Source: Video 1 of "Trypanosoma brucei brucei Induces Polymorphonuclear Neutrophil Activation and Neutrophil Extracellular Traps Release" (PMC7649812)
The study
The authors put neutrophils (PMN) isolated from the blood of healthy dairy cows together with live, motile Trypanosoma brucei brucei trypomastigotes (strain 427) in vitro. They test neutrophil activation and whether neutrophil extracellular traps (NETs, released DNA carrying histones and elastase) are formed.

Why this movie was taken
It is the live-cell counterpart to immunofluorescence on fixed cells. Neutrophils settled for 30 min in a plastic dish, then trypomastigotes were added (about 3 per neutrophil) at 37°C and 5% CO2. The same field is shown in three labelled panels: left, holotomography (label-free, refractive index, grey); middle, DRAQ5 (DNA dye showing nuclei, coloured blue); right, Sytox Green (green, used to detect extracellular DNA). No inhibitor is mentioned. One image per minute; the printed clock runs from 00:00:00 to 02:59:00 (h:min:s). The scale bar has no stated length.

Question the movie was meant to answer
Do neutrophil shape, nuclear shape and the two DNA dye signals change during exposure to the parasites, and if so when and in which cells?

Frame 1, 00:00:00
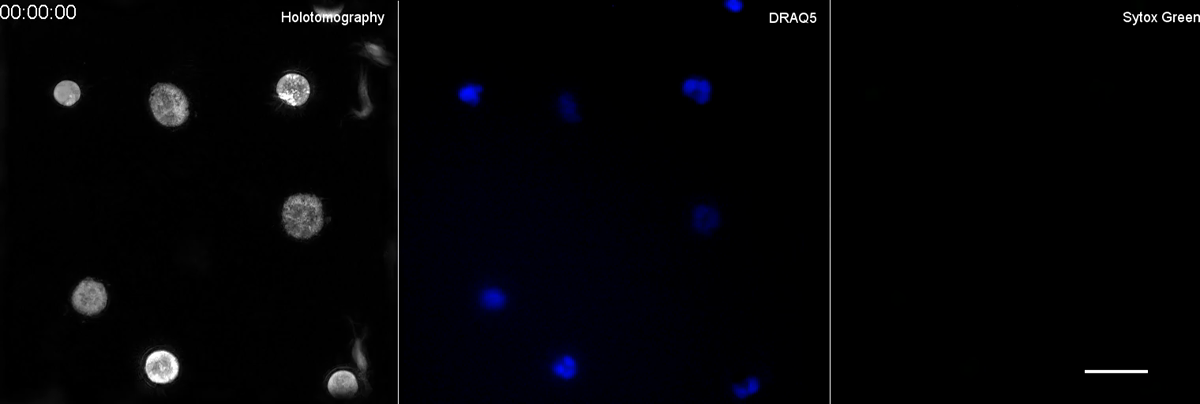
Bovine neutrophils are short-lived phagocytes that pack condensed chromatin into a lobed nucleus and store elastase and other proteases in granules. Besides engulfing microbes, activated neutrophils can decondense their chromatin and expel it as NETs, a process known from other work to involve histone citrullination or elastase cleavage and, often, oxidants from NADPH oxidase. Here they face African trypanosomes, extracellular flagellates whose fast swimming and surface coat make them hard to catch. DRAQ5 enters living cells and reports nuclear shape; Sytox Green is excluded by intact membranes, so it will report either released DNA or a ruptured cell, and cannot alone tell NETs from necrosis.

At time zero no neutrophil shows Sytox Green signal, so their membranes are still intact and no extracellular DNA is detectable. The cells are not uniform, however. Several are compact and round with bright nuclei, some clearly lobed, as in resting neutrophils. Two are broader and granular with dim DRAQ5 signal; the nucleus of the one in the close-up is a loose ring with a darker centre, not a bright cluster of lobes. A ring-like segmented nucleus, focus, uneven dye uptake or a different leukocyte type could explain this; it is not evidence of chromatin loosening. Three slender, curved bodies near two neutrophils are probably trypanosomes, blurred by swimming.

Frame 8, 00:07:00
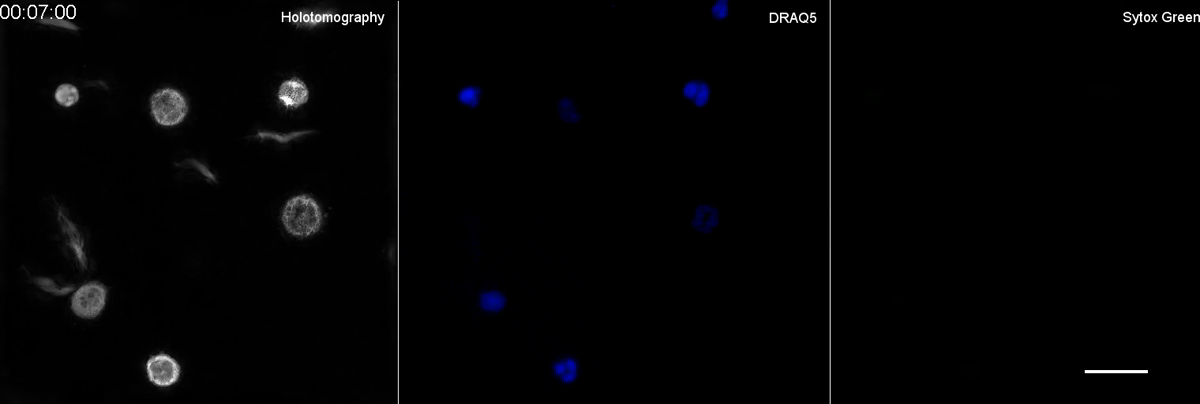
The parasites are now among the neutrophils, but contact has not yet led to detectable membrane rupture or DNA release. Trypanosomes occupy new positions almost every minute, their bodies smeared by flagellar beating during image capture. One is seen beside the upper lobed neutrophil from minute 1 and in most later frames, and by minute 7 two lie against or near the lower-left cell. This could be tethering or repeated encounters; one image per minute cannot tell.

The remaining neutrophils stay round and in place, with no phagocytic cup and no Sytox Green signal. One lobed cell travels several diameters and leaves the field, keeping a round outline without a visible leading edge, so it was probably loosely attached and drifting or pushed rather than crawling.

The broad cell's dim nucleus resolves into a ring with segments, so its chromatin is still lobed. DRAQ5 already falls by roughly a quarter to a half at the peak of every nucleus; such a shared fall points to bleaching or dye redistribution, not to chromatin change in particular cells. Early signalling or degranulation could be under way, but neither dye would report it.

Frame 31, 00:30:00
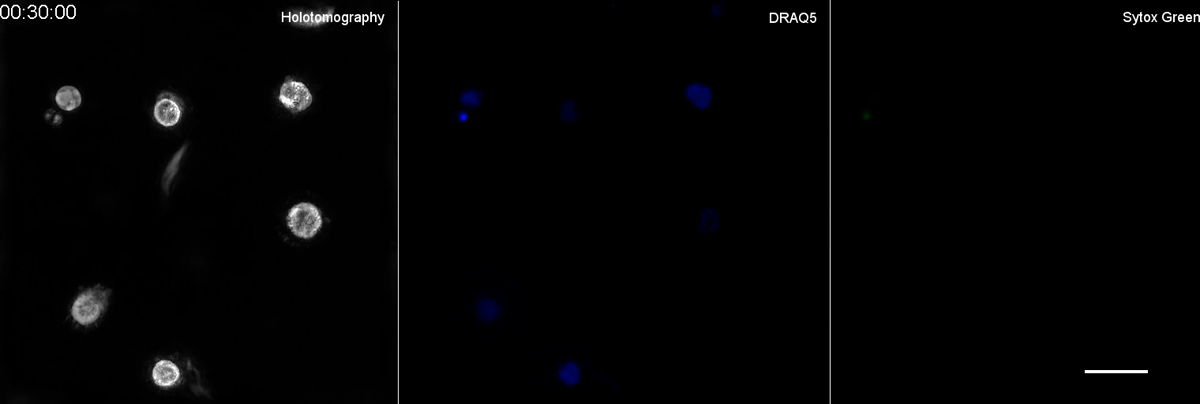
The neutrophils are now changing shape while their membranes still exclude Sytox Green. The upper lobed cell pushes out round blebs by minute 11, which come and go and are fewer by minute 30; this suggests its membrane is detaching locally from the actin cortex under contractile pressure. The broad cell beside it opens a small vacuole-like space by minutes 15-18, then contracts into a dense, sharply rimmed body with a faint cap that still holds the space. The right-hand cell shrinks by about a fifth in projected area, the bottom cell also becomes smaller and denser, and the lower-left cell loses its smooth outline and grows fine spikes. Activation, early NET formation or apoptosis could each begin this way.

DRAQ5 dims further across the field until about minute 25, then levels off. Because the loss is shared, it probably reflects bleaching or dye redistribution more than chromatin loosening, although the lobes of the bottom cell also become less distinct.

The only Sytox Green signal is faint and belongs to a small DRAQ5-positive body that arrives near minute 15 and drifts to the upper-left neutrophil. It is probably a dead parasite or cell fragment, not a NET from these cells.

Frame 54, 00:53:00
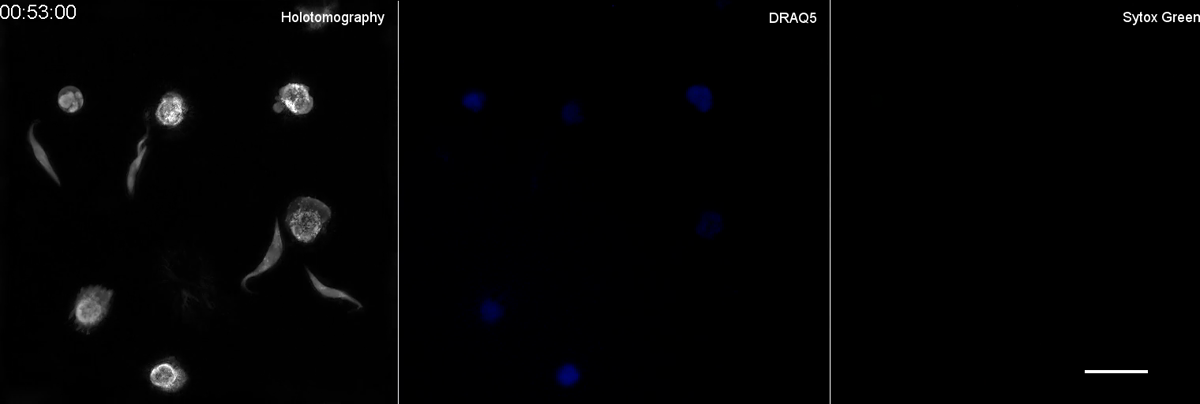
The neutrophils keep remodelling their surface, but after almost an hour with live parasites none has become clearly permeable to Sytox Green or released detectable DNA. The clearest change is in the right-hand cell: it makes a bleb-like protrusion near minute 38, and by minute 42 a granule-free veil borders one side, which persists to minute 53 while the granules stay central. That persistence suggests an actin-supported lamella, although a large, stable bleb is possible. The upper lobed cell still makes short-lived blebs, each at a new place, so its cortex is still contracting and resealing.

DRAQ5 has stopped dimming, and several nuclei look slightly brighter, so this period gives no evidence of chromatin loosening. The small Sytox-positive body drifts away and leaves by about minute 42, so it was never part of a neutrophil.

Trypanosomes are seen more often; at minute 53 four are sharply outlined, two reaching close to neutrophils. They may be briefly slowed or tethered, but no engulfment is visible. The faint tangle between cells is probably a beating parasite, as it lacks DNA signal.

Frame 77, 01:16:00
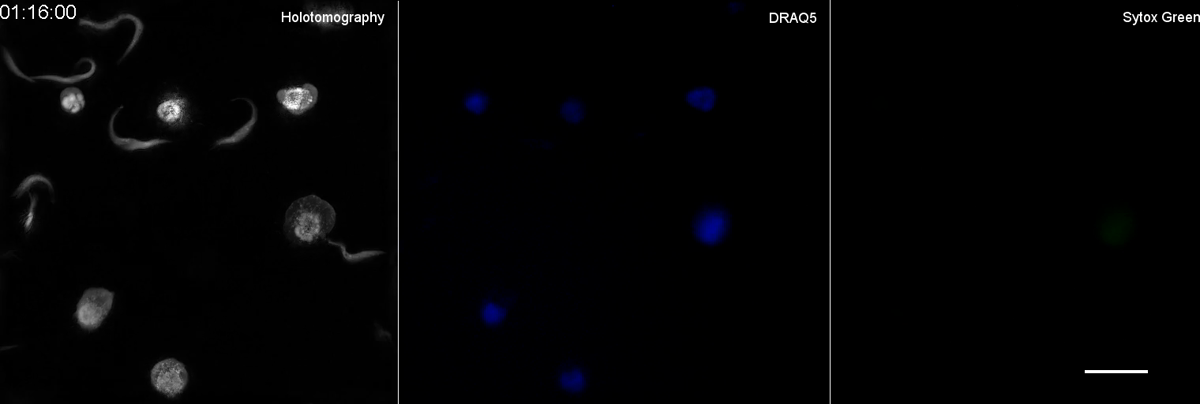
The right-hand neutrophil is the first to lose its membrane barrier: very faint Sytox Green appears over its nucleus around 0:57-1:01 and strengthens steadily to 1:16. DRAQ5 rises there in parallel, more than threefold at its peak, while the nucleus keeps its segmented ring, still clear at 1:13 and 1:15. The smooth oval seen at 1:14 and 1:16 alternates with that ring from minute to minute, so it is focus. Freer dye entry therefore explains the brightening better than chromatin decondensation. The signal stays nuclear, so no DNA has been expelled. Necrosis fits, but so could a NET: in ionomycin-treated neutrophils the membrane leaks early and DNA seeps out slowly afterwards (PMC5423591).

The pale veil of this cell now surrounds most of a granular centre that has lost contrast. With the membrane leaking, it looks more like a swollen blister than the actin-supported lamella I suggested earlier.

The bottom neutrophil loses its dense rim and becomes broader and evenly granular, and the upper lobed cell exchanges small blebs for broader caps; both still exclude Sytox Green. Parasites keep swimming and repeatedly reach the right-hand cell, but others are visited too, so contact alone does not explain its early failure.

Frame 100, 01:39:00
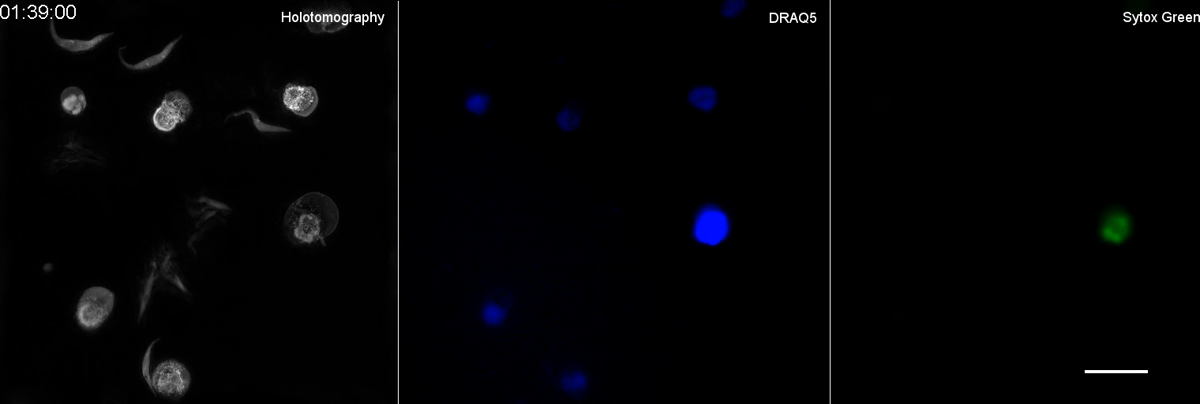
The right-hand neutrophil is now losing its barrier progressively, while its DNA stays within the nucleus. Sytox Green climbs steadily from 1:16 to 1:39, and DRAQ5 rises steeply by 1:24 and then saturates. Such parallel gains probably reflect freer dye entry, and perhaps more accessible chromatin. DRAQ5 still shows a ring with a hollow centre at 1:24, and Sytox Green is ring-like and patchy at 1:39, so the lobes have not visibly merged. The larger DRAQ5 area afterwards may be glare from saturation.

A second neutrophil, cut off by the upper edge of the field, begins to leak: Sytox Green is just detectable by about 1:30-1:33 and clearer by 1:39, with DRAQ5 rising beside it, roughly half an hour after the right-hand cell.

The right-hand cell's pale veil rounds into a thin-walled balloon around a shrunken, ring-like core, consistent with water entering and soluble protein leaking out. This favours lytic swelling, but NET formation stalled before expulsion still fits. Between 1:20 and 1:24 the upper-middle neutrophil replaces its ragged halo with a sharply rimmed body and a lasting fainter cap; it still excludes Sytox Green. Parasites keep moving between cells, with no sign of capture.

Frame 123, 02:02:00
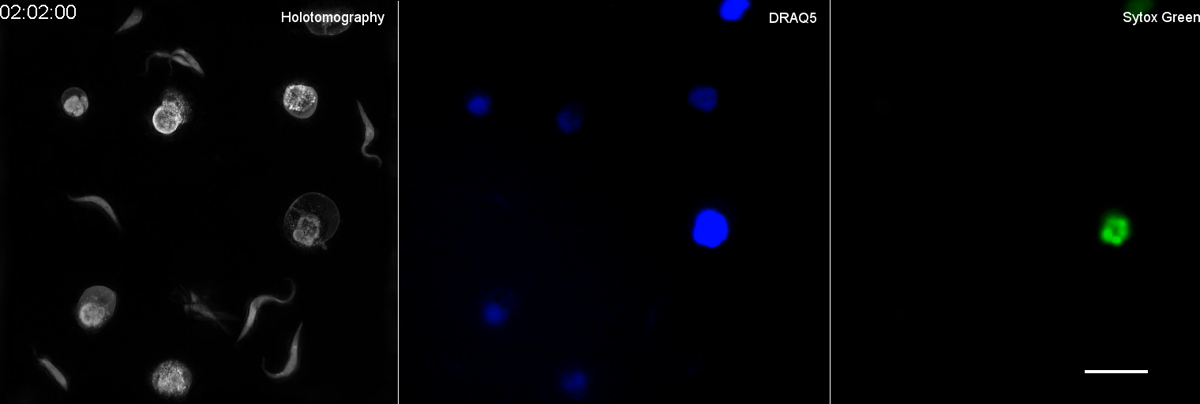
The upper-edge neutrophil's leak, already detectable by 1:39, now becomes obvious: its DRAQ5 climbs steadily and is intense by 1:56-1:58, with Sytox Green rising alongside. This repeats the right-hand cell's parallel dye gain about half an hour later, so failure is asynchronous, cell by cell.

The right-hand neutrophil's Sytox Green keeps brightening and, when in focus at 1:58 and 2:02, resolves into a segmented ring with a hollow centre. Its chromatin therefore keeps its ring-like nuclear organisation after an hour of leakage; the smooth DRAQ5 oval is saturation. No DNA is expelled, which favours lytic death over an advancing NET.

The upper-middle neutrophil's cap turns looser and speckled beside its rimmed body, perhaps from granule redistribution, yet it excludes Sytox Green. The upper-left cell stays round and lobed, so response varies.

Several trypanosomes now linger in nearly the same places and look sharper, some far from any neutrophil. They may be slowing or adhering to the dish; no extracellular DNA is visible to trap them.

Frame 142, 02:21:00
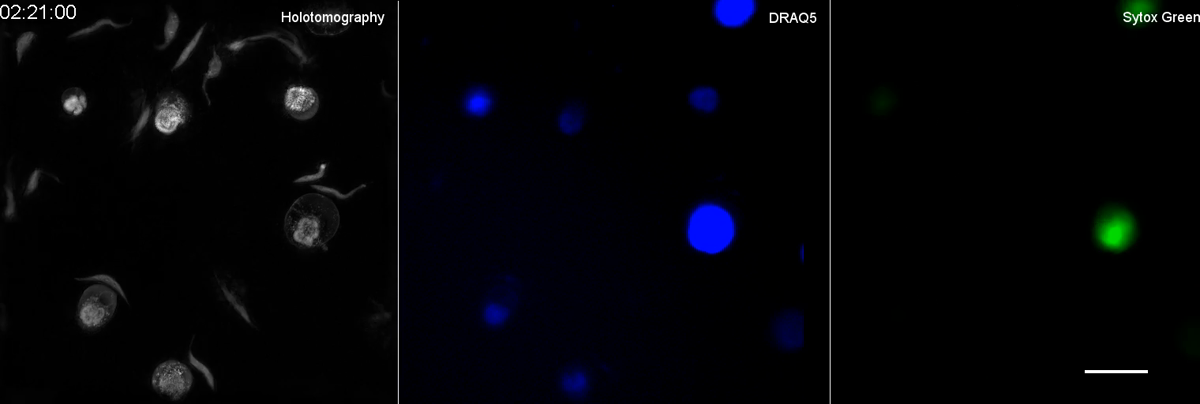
A third neutrophil, the upper-left cell that had stayed round and lobed, is now beginning to leak: a barely detectable Sytox Green signal at 2:18 becomes clearer by 2:21, when its DRAQ5 also brightens. It does not balloon like the right-hand cell; its pale cytoplasm fades abruptly around 2:18, leaving a thin rim around still-distinct lobes. Permeability therefore does not require prior swelling or lobe loss here. Late apoptosis turning to secondary necrosis is possible, but so is direct membrane damage.

The lower-left neutrophil still excludes Sytox Green, yet a smooth vacuole-like sphere becomes distinct in its granule-free cap from about 2:15, so its cytoplasm is reorganising behind a working barrier.

The right-hand nucleus seems to swell and shrink repeatedly, but this follows focus. Its segmented Sytox Green ring is visible again at 2:08; the signal then reaches the display ceiling, which fills the ring in, with no DNA strands spreading outside. The upper-edge cell leaks further.

The trypanosomes I thought were slowing have mostly moved on. Two remain beside the right-hand cell from 2:15 to 2:21, perhaps loosely tethered, without visible extracellular DNA or engulfment.

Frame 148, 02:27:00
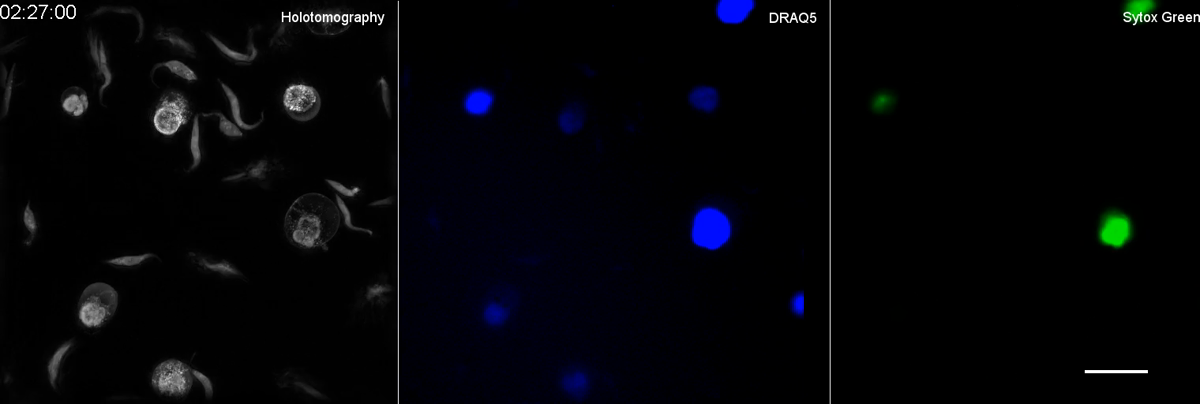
The upper-left neutrophil is passing from slight leakage to clear permeability, yet its nucleus keeps its architecture. Sytox Green climbs steadily from 2:21 to 2:27 without a sudden step; it looks patchy in minutes when the nucleus is sharp, while the lobes remain distinct inside a thin, pale remnant of cytoplasm. The dye is therefore reaching chromatin still packed in lobes. That argues against the PMA-type NETosis in which nuclear swelling comes first (PMC5423591), and favours secondary necrosis or direct membrane damage.

The right-hand cell's Sytox Green stays nuclear, with no strands spreading outside; its more uniform look at 2:27 reflects focus and a saturated display. The upper-edge cell still leaks; the remaining adherent neutrophils exclude the dye.

The two trypanosomes beside the right-hand cell hold nearly the same positions throughout, about twelve minutes in all. This could be tethering, perhaps to its exposed membrane, or a link between the two parasites. Another lingers beside the bottom neutrophil, and several crowd the upper-middle one while still changing pose. Since those two hosts still hold back Sytox Green, released DNA is not needed to explain this lingering.

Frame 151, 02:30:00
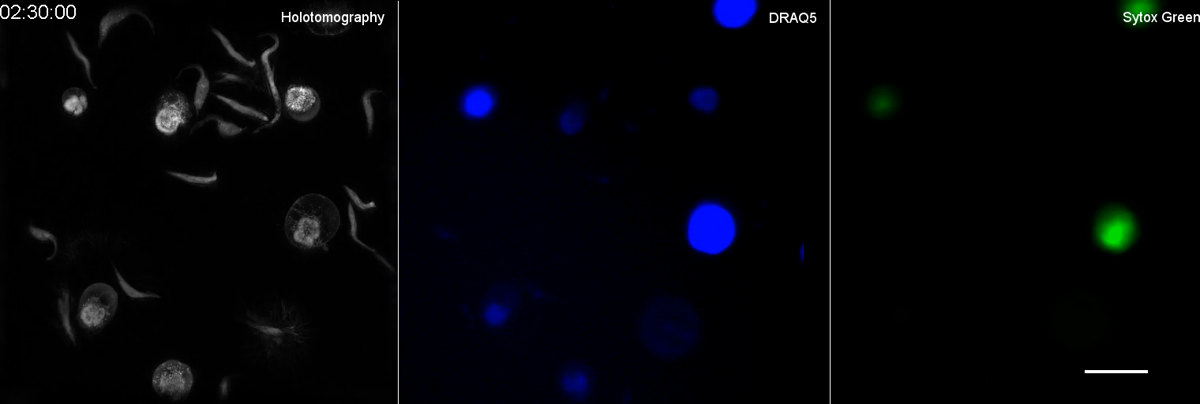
No neutrophil changes state in these three minutes; the new Sytox Green event is a body passing through. It enters at the edge of the field, carries both DNA dyes and travels past the right-hand neutrophil, so it was not expelled from that cell. It is compact at 2:29 and a broad, dim disc at 2:30, most simply because it left the focal plane, not because its DNA unravelled. A blurred, parasite-like body accompanies it each minute, so it may be a dying trypanosome, or a dead-cell fragment or DNA clump towed by a live one.

The leaking neutrophils' signals alternate together between sharp and diffuse, so this is focus and not chromatin expanding and condensing.

The two trypanosomes beside the right-hand cell remain, though one changes pose, while the one at the bottom neutrophil has left, so that contact was reversible.

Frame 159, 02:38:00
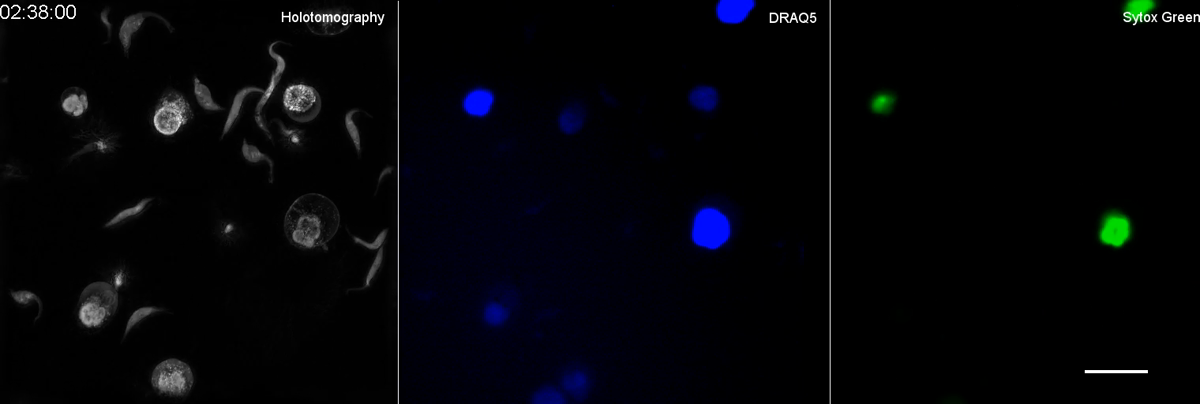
The lower-left neutrophil shows the first trace of Sytox Green over its nucleus, about one hundredth of the right-hand cell's signal, from about 2:34. Its barrier may be starting to weaken, although its cap, vacuole and nucleus keep their form. The right-hand, upper-left and upper-edge cells remain permeable; the other adherent neutrophils still exclude the dye. The right-hand nucleus again resolves as a ring with a hollow centre at 2:38, so chromatin stays inside long after leakage begins. This still favours lytic death, although a NET stalled before expulsion remains possible.

The travelling double-stained body stays a broad, dim disc at 2:31, then is compact at 2:33 beside a blurred parasite. This supports defocus rather than DNA unravelling. A similar body at the bottom edge by 2:38 is probably the same one.

The two trypanosomes beside the right-hand cell form a V from about 2:32, apparently joined at one end. They could be daughters finishing cytokinesis, which weakens my case for tethering. Several parasites fan out from a point against the upper-right neutrophil at 2:31 but separate within a few minutes; only a long one stays, bending in place, perhaps loosely anchored, without visible engulfment.

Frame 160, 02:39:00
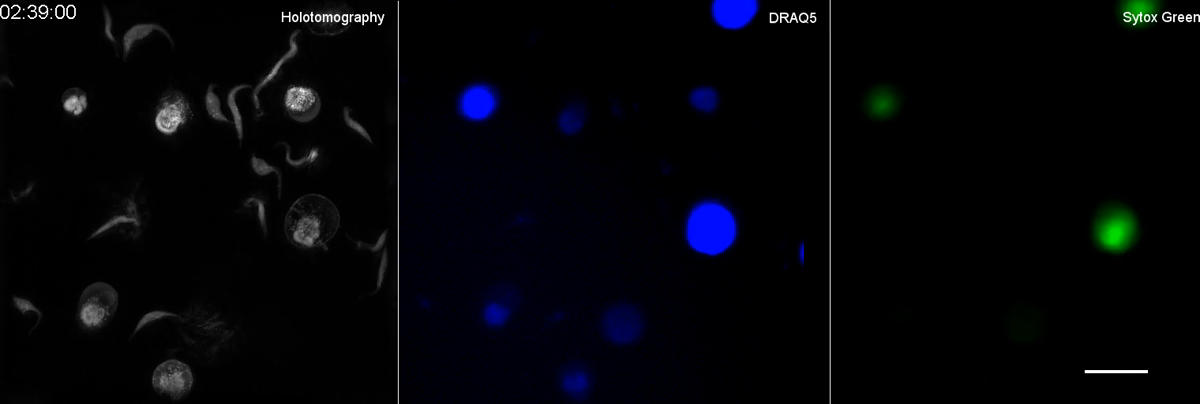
No additional neutrophil becomes permeable in this minute; the new DNA signal between the bottom and right-hand neutrophils is most likely the travelling body returning from the lower edge. It is again a broad, dim disc, visible in DRAQ5 and barely in Sytox Green, lying over a blurred, fibrous tangle. The tangle could pass for a NET, but a similar one further left has no matching Sytox Green, so both are probably beating trypanosomes, this one perhaps towing a dead cell or DNA clump.

All three leaking nuclei turn broader and smoother together, which points to a focus shift rather than sudden chromatin decondensation.

The V-shaped pair beyond the right-hand cell is dimmer but still joined, which suits parasites linked to each other, by division or adhesion. The long parasite near the upper-right neutrophil straightens but remains, still consistent with loose anchoring. A DRAQ5 sliver at the edge of the field brightens as the leaking nuclei broaden, so it is probably out-of-focus light from a stained cell outside.

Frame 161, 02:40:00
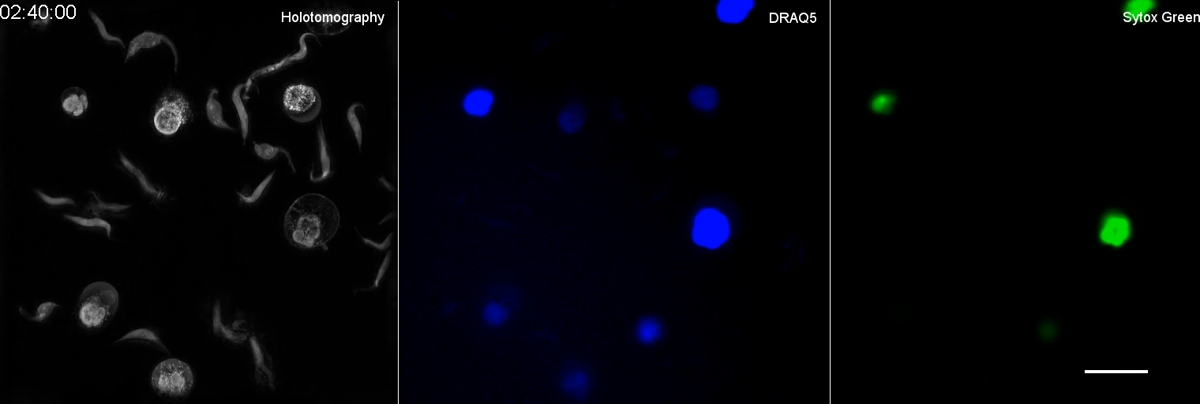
No neutrophil changes state in this minute, and the three permeable cells still hold their DNA within the nucleus. Their nuclei sharpen together: the right-hand Sytox Green signal is again a compact ring with a darker centre, and the upper-left one shrinks to its lobes. Chromatin that had truly decondensed a minute ago would hardly repack in step in separate dead cells, so the smoothing was focus. A very faint DRAQ5 haze fills the right-hand cell's balloon, as it has for at least twenty minutes, without comparable Sytox Green; the lower-left cell's granule-free cap has a similar haze. It is probably dye in residual cytoplasm or scattered light rather than escaping DNA.

Both fibrous tangles are gone, with discrete trypanosomes in their neighbourhoods, which strengthens the view that they were beating parasites and not NETs. The travelling DNA body has moved slightly and become compact again, near the tip of a parasite, so towing remains plausible. Many trypanosomes still change pose and position, so the population remains motile, with no visible entrapment or engulfment.

